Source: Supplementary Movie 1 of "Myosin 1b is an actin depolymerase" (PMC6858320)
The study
The authors use purified proteins in vitro (rabbit muscle actin, full-length myosin 1b (Myo1b) purified from HEK293 cells) and TIRF microscopy of single filaments to test how this membrane-associated motor affects actin filaments, with the motor fixed to glass or bound to a lipid bilayer.

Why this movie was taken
It is the basic assay with Myo1b immobilised on a glass coverslip at high density (8000 per µm²) and 2 mM ATP. There are no cells. Grey signal is fluorescent actin. Left (a, "Stab. Fil."): filaments stabilised with fluorescent phalloidin. Right (b, "Pol. Fil."): filaments with 1.2 µM actin in solution, 10% labelled with Alexa594, so that they can polymerise. The white arrow in each panel stays at the initial position of one filament chosen for analysis; a white box surrounds that area. Each panel has its own clock in seconds: a runs 0 to 240, b runs 0 to 120, over 13 frames. Scale bar 5 µm.

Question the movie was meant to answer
What happens over time to the position, length and integrity of filaments on the Myo1b-coated surface, in each of the two preparations?

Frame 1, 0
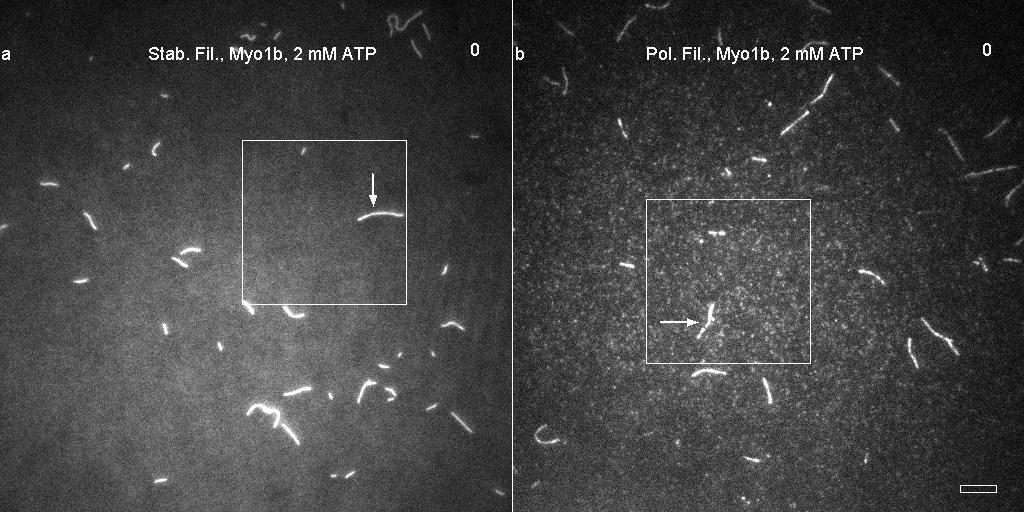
This is a stripped-down motility system: actin filaments lying on a dense carpet of Myo1b, a single-headed motor fixed to glass, with ATP to drive its cycle. In other work, Myo1b steps slowly toward the barbed end and holds actin longer under load. Because the motors cannot move, their strokes should push each filament along with its pointed end leading. The two preparations differ in what the filament ends can do. Phalloidin locks subunits together on the left, so stabilised filaments should mainly report transport. On the right, 1.2 µM actin is well above the barbed-end critical concentration, so filaments should elongate unless the motor alters subunit exchange. The test is whether sliding only moves actin or also changes its length or breaks it.

At clock 0, both surfaces hold separate filaments, mostly a few micrometres long. Many are gently curved and in focus along their length, consistent with motors holding them at several points. The chosen stabilised filament is smooth and about 6 µm long; the chosen polymerising one is about 5 µm, kinked and beaded, possibly two overlapping filaments. Sparse labelling probably explains the beading, and the surrounding specks are probably labelled actin near the surface. A single frame cannot yet show gliding, polarity or growth.

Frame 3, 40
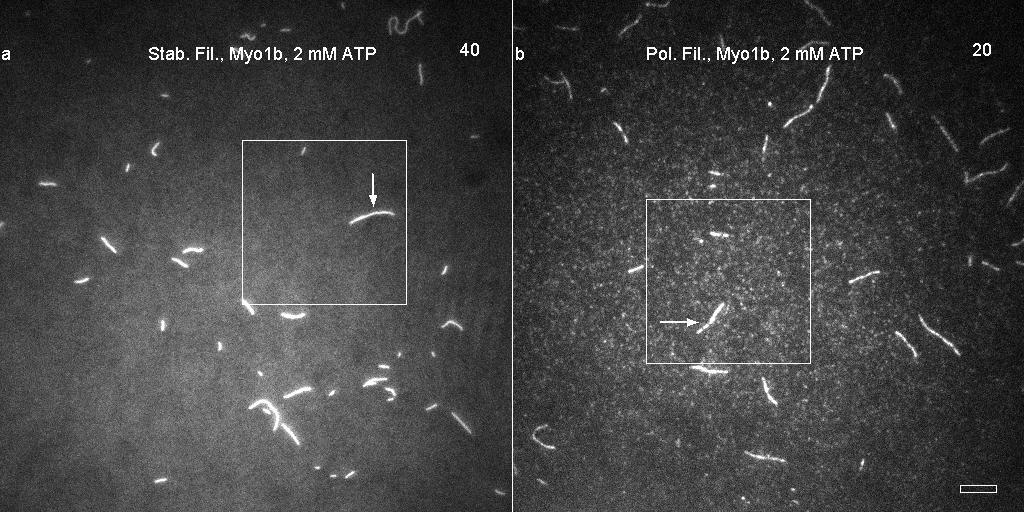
Myo1b is now visibly transporting actin. The chosen stabilised filament barely moved in the first 20 s, then slid about 1 µm along its own axis beneath its arrow, at constant length (about 6 µm). The leading end should be the pointed end. Neighbours vary: one short filament travelled about 4 µm in 40 s while others hardly shifted, probably because some are held by inactive or tightly bound heads. Phalloidin filaments are thus moved without measurable subunit loss.

In the polymerising preparation, only 20 s have passed. Several filaments slid about 1 µm, while the chosen one mainly pivoted its upper part and straightened, as if partly released from motors. Its length is almost unchanged. Free barbed ends at 1.2 µM actin should add roughly 0.7 µm in this time, so neither growth nor its suppression is yet established. One filament's jump from about 2 to 5 µm within 10 s is too fast for polymerisation; probably more of it landed on the surface.

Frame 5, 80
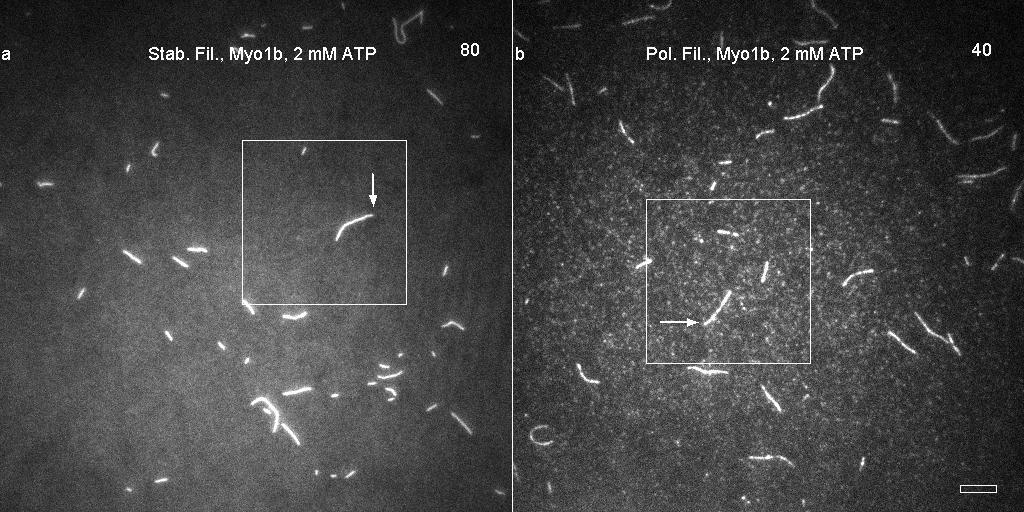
Myo1b is now carrying the chosen stabilised filament steadily: both halves of this interval give similar displacement, and its rear has travelled nearly 3 µm in 40 s (about 70 nm/s), reaching the arrow. Its length stays near 6 µm. The front has swung into a bend that the body follows, probably because the free tip fluctuates before new motors catch it. Other filaments remain almost stationary, so engagement is still uneven.

In the polymerising preparation, the chosen filament has gone from pivoting to gliding, advancing 1.5–2 µm along its axis in 20 s. It measures perhaps 0.5 µm longer, close to the expected barbed-end growth but within measurement error, so motor effects on assembly remain unresolved. Two filaments a few micrometres long appeared within 10 s, too fast for growth, so they probably landed; one then turned sharply. Another filament now has an abrupt kink with a possible gap, which could be buckling, a break or overlapping filaments.

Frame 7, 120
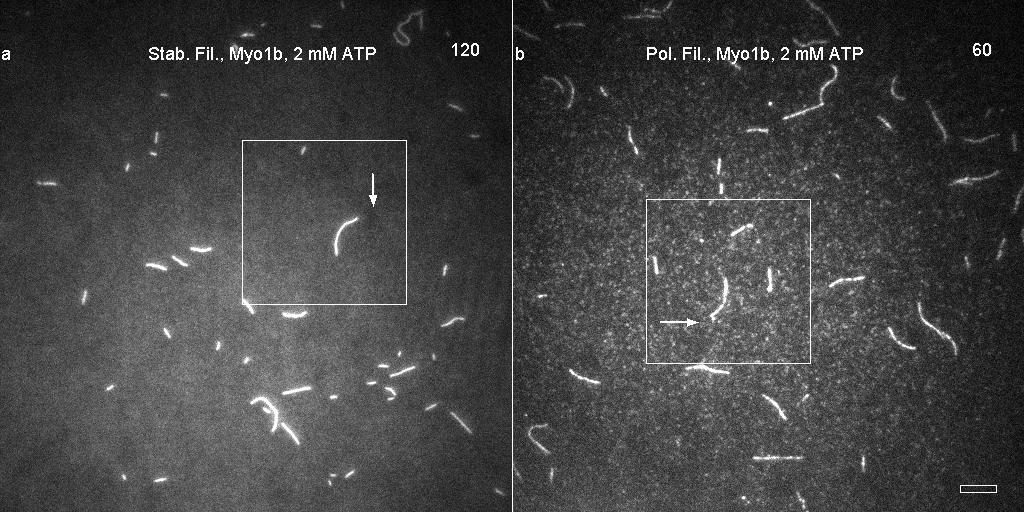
Myo1b keeps sliding the chosen stabilised filament at a slightly slower pace, about 2 µm in 40 s (roughly 50 nm/s). Its tail follows the bend laid down by the front, as expected when many fixed heads guide the filament, and its length stays near 6 µm. Another filament travelled about 3 µm and turned, while several neighbours stayed put. A short hooked filament now shows as a fixed rod beside a pivoting one, either two overlapping pieces coming apart or a break.

In the polymerising preparation, the chosen filament's rear advanced 1–1.5 µm in 20 s and its leading part curved, so speeds are comparable. It now measures about 6 µm, some 0.7 µm longer than at the start. Glided and pinned neighbours gained 0.6–1.2 µm over the same 60 s, where a free barbed end should have added roughly 2 µm. Ends are therefore growing, but probably more slowly than expected. One 2.4 µm filament made a tight turn without shortening or breaking. The long filament that looked kinked and gapped shows two tips passing side by side before they touch again, so it is more likely two filaments lying end to end than one that buckled or broke.

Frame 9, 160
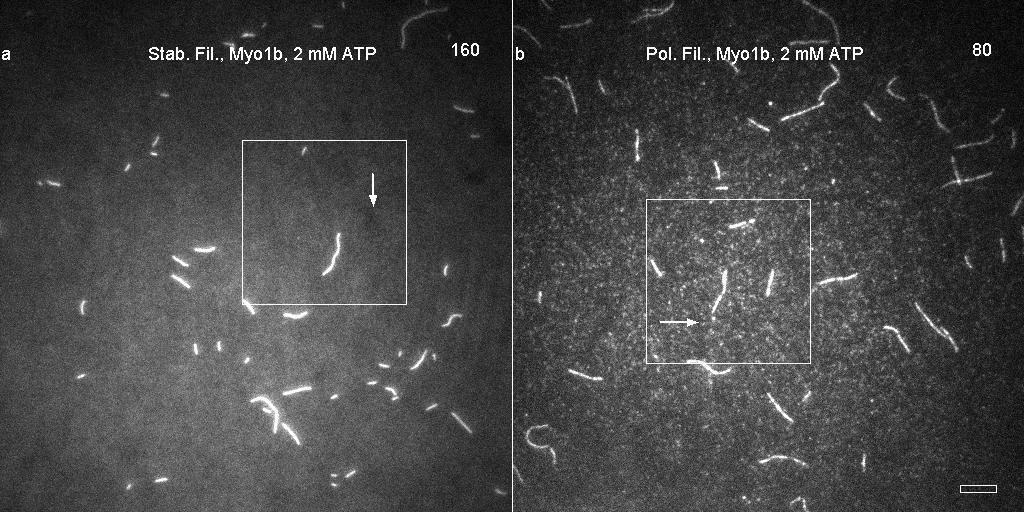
Myo1b keeps driving the chosen stabilised filament along its bent track, but its pace varies. The filament slid about 2 µm in the first 20 s and just over 1 µm in the next, still about 6 µm long. Two nearby filaments sped up instead; a short one barely moved, then travelled about 4 µm and turned, perhaps freed from a strongly bound head or briefly detached. A cluster of longer filaments stayed put, so local attachment probably sets pace more than filament length. Elsewhere a 2 µm rod parted from a small spot that stayed fixed, which could be a break or two overlapping pieces separating.

The chosen polymerising filament straightened and advanced about 1 µm in 20 s, faintly labelled at its rear. It measures roughly 6 µm. The speck behind it was already beside the filament at the start and has not moved, so it is unrelated actin rather than a shed fragment. Neighbours have gained 0.8–1.8 µm in 80 s, against nearly 3 µm expected of a free barbed end, so assembly continues but looks slowed. A neighbour pivoted and swung back, suggesting few attachments, while a straight filament bowed into an arch without clearly breaking.

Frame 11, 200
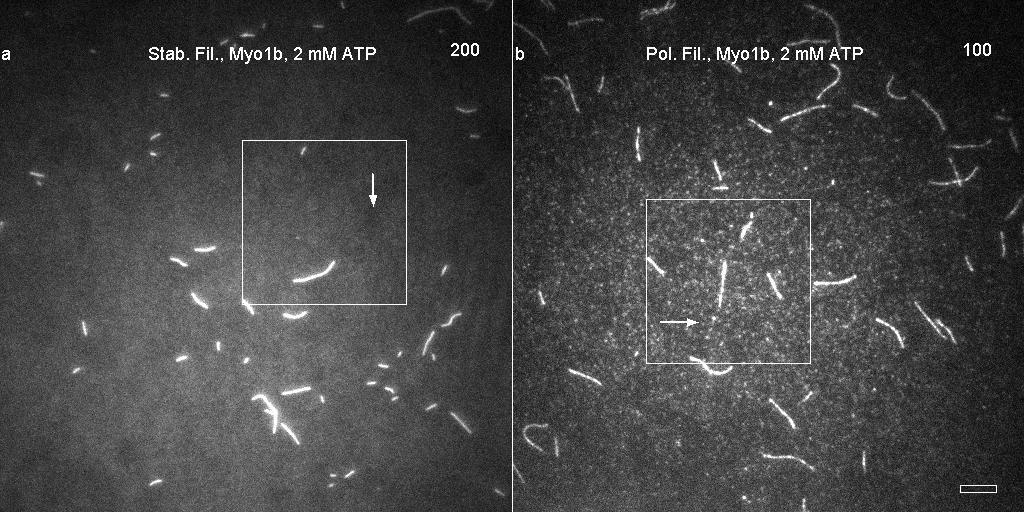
Myo1b now drives the chosen stabilised filament at its fastest pace so far, about 2.3 µm in the first 20 s and 1.8 µm in the next (roughly 100 nm/s). Its leading end has turned sideways and the body is following around the bend, still about 6 µm long, so faster gliding costs no detectable subunits. The cluster of longer filaments remains held, while shorter neighbours slide and turn.

In the polymerising preparation, the chosen filament bowed at its rear, then straightened as it advanced 1–1.4 µm in 20 s. It measures about 6.2 µm, roughly 1 µm longer than at the start, whereas a free barbed end should have added about 3.4 µm by now. Neighbours have gained 1.2–2.1 µm. Uneven labelling keeps its distance from the leading end while the trailing end moves away from it, so actin is being added at the rear, presumably the barbed end. Slowed growth, perhaps through motor action at that end, is a plausible reading; shortening is not. Two neighbours pivoted strongly, probably on few attachments. A forked long filament now appears as two offset filaments, more likely sliding apart than breaking.

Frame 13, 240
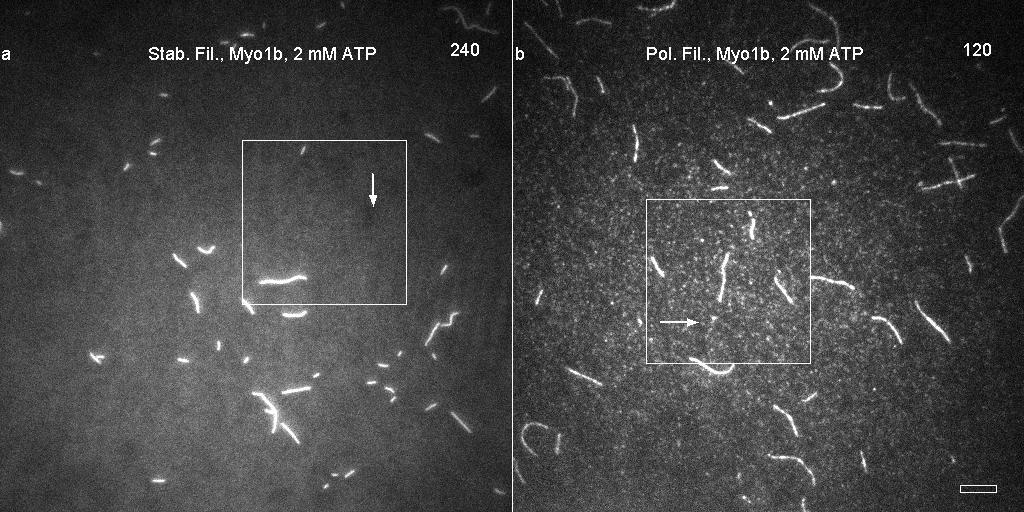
Myo1b now moves the chosen stabilised filament faster than in any earlier interval. It slides about 2 µm in the first 20 s and 2.6 µm in the next (100–130 nm/s), and as the rear comes round the bend the body nearly straightens at about 6 µm. Micrometres of transport have therefore cost it no measurable actin, as expected of phalloidin-locked subunits. Two short filaments converge and cross into a Y, so a branched outline here need not mean true branching. Most of the larger cluster stays held, though one arched member has flattened at its free tip.

In the polymerising preparation, the chosen filament's front advances a little over 1 µm in 20 s and its rear less than 1 µm. It is now 6.5–7 µm, a gain of 1.2–1.5 µm since the start (about 12 nm/s), whereas a free barbed end should have added about 4 µm. Neighbours grew at roughly 12–23 nm/s, so slow growth is shared and not a blocked or damaged end on one filament. Motor strokes at the trailing barbed end are a plausible cause, but this movie lacks the motor-free control needed to show it. The two offset filaments realign into one line, supporting sliding over breakage, and no severing is clear in either preparation.

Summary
Fixed Myo1b motors use ATP to stroke along actin and push each filament, presumably pointed end first, while subunit exchange at the ends sets its length. The chosen stabilised filament barely moved before clock 20. By 240 it had travelled about 18 µm along a bent path, averaging 75 nm/s. Its pace ranged from roughly 50 nm/s around 80–120 to 100–130 nm/s at the end, with length near 6 µm throughout. Some neighbours slid and turned, but most of a cluster stayed held.

The chosen polymerising filament pivoted during 0–20, then glided, bowed and straightened, its front ending about 7 µm away by 120. It lengthened from about 5.3 to 6.5–7 µm (about 12 nm/s). Seven neighbours, gliding or pinned, gained about 1.4–2.5 µm over the run (12–23 nm/s). These filaments therefore do grow while transported, but more slowly than the roughly 34 nm/s expected of a free barbed end at 1.2 µM actin.

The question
The movie answers partly. Position is clear: Myo1b transports filaments in both preparations at similar speeds (stabilised, clocks 0, 80, 120, 200 and 240; polymerising, 0, 40, 60, 100 and 120), near the 50 nm/s reported in later work (PMC7522023). Stabilised length is also clear, constant within error. Polymerising filaments lengthen steadily, best seen between 0 and 120. Slowing by Myo1b remains an inference here, for want of a motor-free control in the same buffer. It is supported by a companion motor-free recording, apparently at 0.6 µM actin, where filaments grew about 15 nm/s as textbook rates predict, and by later work reporting a fall from 7.4 to 5.3 subunits/s on Myo1b (PMC7522023). Net shortening is not seen. On integrity, filaments bend, pivot and cross, but I found no definite severing. Polymerising gaps and forks came from sparse label or overlapping filaments. Two short stabilised filaments each separated into two pieces, around 100 and 160; overlap can explain both, so rare breaks are not excluded.

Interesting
1. Growth is at the trailing end. In four gliding polymerising filaments the front outran the rear by about 1.4–2.5 µm, and uneven labelling kept its distance from the leading end while the rear extended. This fits a trailing barbed end, where motor strokes could affect subunit exchange. Good confidence for the end, moderate for polarity; marking barbed ends while varying motor density and ATP would test the motor's role.

2. Gliding is uneven: the chosen stabilised filament sped up late, while most of a nearby cluster stayed held for 240 s and one arched member only swung its free tip by about 3 µm. Inactive or load-locked heads may act as brakes. The difference is clear, its cause is not; removing dead heads by actin affinity, or labelling motors, would test this.

3. A less mobile polymerising filament bowed yet lengthened by about 2 µm. Its label pattern shifted at one end only, so growth was terminal and the bending more likely came from motors pushing against a pinned segment. Low confidence; repeating with motors in a fluid bilayer, or with barbed ends capped, would distinguish these.

